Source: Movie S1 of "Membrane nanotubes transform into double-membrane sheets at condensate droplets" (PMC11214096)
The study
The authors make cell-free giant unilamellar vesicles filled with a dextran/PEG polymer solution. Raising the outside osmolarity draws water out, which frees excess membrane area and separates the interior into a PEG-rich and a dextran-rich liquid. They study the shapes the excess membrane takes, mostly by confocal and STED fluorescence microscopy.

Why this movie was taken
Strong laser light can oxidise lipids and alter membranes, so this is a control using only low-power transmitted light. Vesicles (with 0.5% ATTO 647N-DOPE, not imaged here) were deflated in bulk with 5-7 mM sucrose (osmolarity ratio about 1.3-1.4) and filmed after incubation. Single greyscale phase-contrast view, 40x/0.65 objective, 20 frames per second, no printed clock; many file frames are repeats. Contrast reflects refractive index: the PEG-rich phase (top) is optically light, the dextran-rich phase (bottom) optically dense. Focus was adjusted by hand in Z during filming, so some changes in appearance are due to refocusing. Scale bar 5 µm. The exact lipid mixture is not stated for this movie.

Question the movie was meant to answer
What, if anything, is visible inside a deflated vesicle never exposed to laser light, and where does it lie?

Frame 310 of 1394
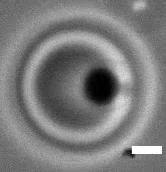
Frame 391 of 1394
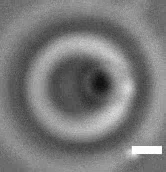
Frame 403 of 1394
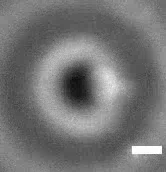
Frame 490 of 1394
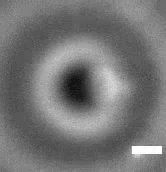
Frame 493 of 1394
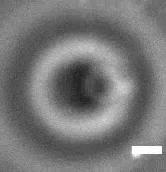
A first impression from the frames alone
The body seems to focus light by itself, which suggests a thick, optically dense object and not only a flat double-membrane sheet. Seen: the body is nearly black when sharp (frames 279, 597, 1273). As focus moves on, its core narrows (391), and a bright patch replaces it on the same side (403). That patch is at its most intense at 478, as a compact spot near the body's position. The vesicle's own central bright spot appears separately, in a more defocused plane (438). Known: an inclusion with higher refractive index than its surroundings works as a converging lens, and a smaller one of similar index contrast focuses closer to itself. A 4 nm bilayer delays light very little, and a flat sheet has no lens power. Inference: most of the contrast comes from a volume of dense material several micrometres thick, most simply dextran-rich liquid. An inward bud filled with outside sucrose should be optically lighter than the polymer lumen and should diverge light, so this sequence counts against it. A sheet could still lie on or around such a droplet. If the paper's excess membrane is a sheet, this contrast may not be reporting the sheet itself.

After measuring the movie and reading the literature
Control movie's dark "sheet" looks too optically dense
In the one vesicle filmed without laser light, the black disc presented as a thin double-membrane sheet changes brightness far more than optical models predict for such a sheet, and with the sign of material denser than its surroundings; what that material is remains unknown.

The tests that would settle identity, labelled dextran, labelled membrane and measured optical path in this vesicle, do not exist. Everything below is one vesicle in one movie, read through models.

When a polymer-filled vesicle is deflated, spare membrane can fold into a thin double sheet between its two inner liquids. Movie S1 is the paper's laser-free control, and its caption calls the black circle the sheet.

What is seen: a 5.3 µm body, tethered at the right rim, sits at the display floor in frames 136-358, shrinks by 391, and becomes a bright patch (247 at 424, 240 at 478). The vesicle's own bright centre comes later in focus, at 439. The change reverses at both crossings (2 of 2). The first reader missed that on the other side of focus the body is a bright disc (943-1036), with zero contrast near 79/874.

A bright patch alone does not prove a lens. I therefore simulated phase contrast, fitted the optics to the body-free side, then added candidates. In 5 of 5 optical settings a dense body fitted best, a flat sheet gave contrast no greater than 0.03 against measured -0.73 to +0.91, and a bud of outside medium had the wrong sign. So the reader's inference of dense material, and against an outside-medium bud, holds within these models.

Evidence against my reading: misfit remains in all fits, the late bright patch is underpredicted, and two settings give only a modest gain over no body. Depth is inferred from the rim fit. A lipid-only sheet has the right sign, though too little strength, so a stack of membranes is possible. A disc 1 µm thick fits as well as a sphere, so thickness and lens action are unproven.

Identity is open. A dextran-filled bud beneath the vesicle needs no added index, and such budding is known (PMC6465328; budding-only vesicles in the source). An inner dextran droplet fits only with an index step larger than I expect near the binodal. Lipid lumps and small inner vesicles are visible in Fig. S13, which makes a lipid inclusion at least as plausible. The tethered outline resembles fluorescent sheets, so a sheet may accompany the dense material.

The paper attributes the black circle to refractive index without testing sign or amount. What is new is narrow: this one object is optically stronger than a single sheet should be, so the movie alone does not show that it is one. The paper's fluorescence evidence for sheets is untouched.

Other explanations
1. Single bare sheet at the interface: contrast at most 0.03 in 5 of 5 settings; a 500 nm gap gives the wrong sign in focus. About 8%. For it: the tethered round outline matches fluorescent sheets (S3 frame 1171; Fig. 4; Fig. S11). 
2. Inward bud or swollen cisterna of outside medium: bright where the movie is black in 5 of 5 settings; reversed focus order does not rescue it (MSE 0.289-0.584). About 4%. 
3. Lipid lump, stacked membranes, tube knot or nested vesicle: thin dense disc fits equally, and Fig. S13 (before deflation) shows bright membrane lumps and small inner vesicles inside several GUVs. About 35%. 
4. Outward dextran-filled bud below the vesicle: MSE 0.112, r 0.85, no extra index needed; but the neck runs to the projected rim, and free space below is unknown. About 25%. 
5. Dextran droplet or bulged interface inside, with or without a sheet: right sign (r 0.81), but at an assumed near-binodal index step of +0.003 only 0.31 of contrast against 0.73; +0.008 fits (MSE 0.115). About 20%. 
Remainder about 8%, including model error.

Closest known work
Nearest: PMC6465328 (opened in passages): side-view phase contrast of dextran/PEG vesicles in which the dextran-rich droplet buds out on deflation (Fig. 9d,e, caption read, figure not viewed). Same: dense dextran bud, same imaging mode. Different: seen from the side and not interpreted as a sheet. PMC11214096 (source, opened): same object, explained as a sheet, no optical test. PMC12669041 (search opening only): quantitative phase imaging of condensates, a method. Left as new: only that this one control object has an optical sign and strength that a single sheet does not give in our models.

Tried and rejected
One-dimensional embedding as a focus axis tore and mixed both focal ends; replaced by ordered fits to simulated rim profiles. First robustness run used 7 illumination directions, which left a false left-right difference up to 0.29 in a vesicle with no body; rerun with 8 directions, where it is zero. Dense body at the top (-9 to -11 µm): r -0.11 to 0.03. Reversed focus order fits worse with no body (0.255 against 0.159), but a reversed order with a dense body at the mirrored depth still gives r 0.85 (MSE 0.185), so which way is down rests on the rim fit. Very dense droplet (+0.03) overshoots, MSE 0.794. A 10 nm path disc has r 0.88 but contrast only -0.16.

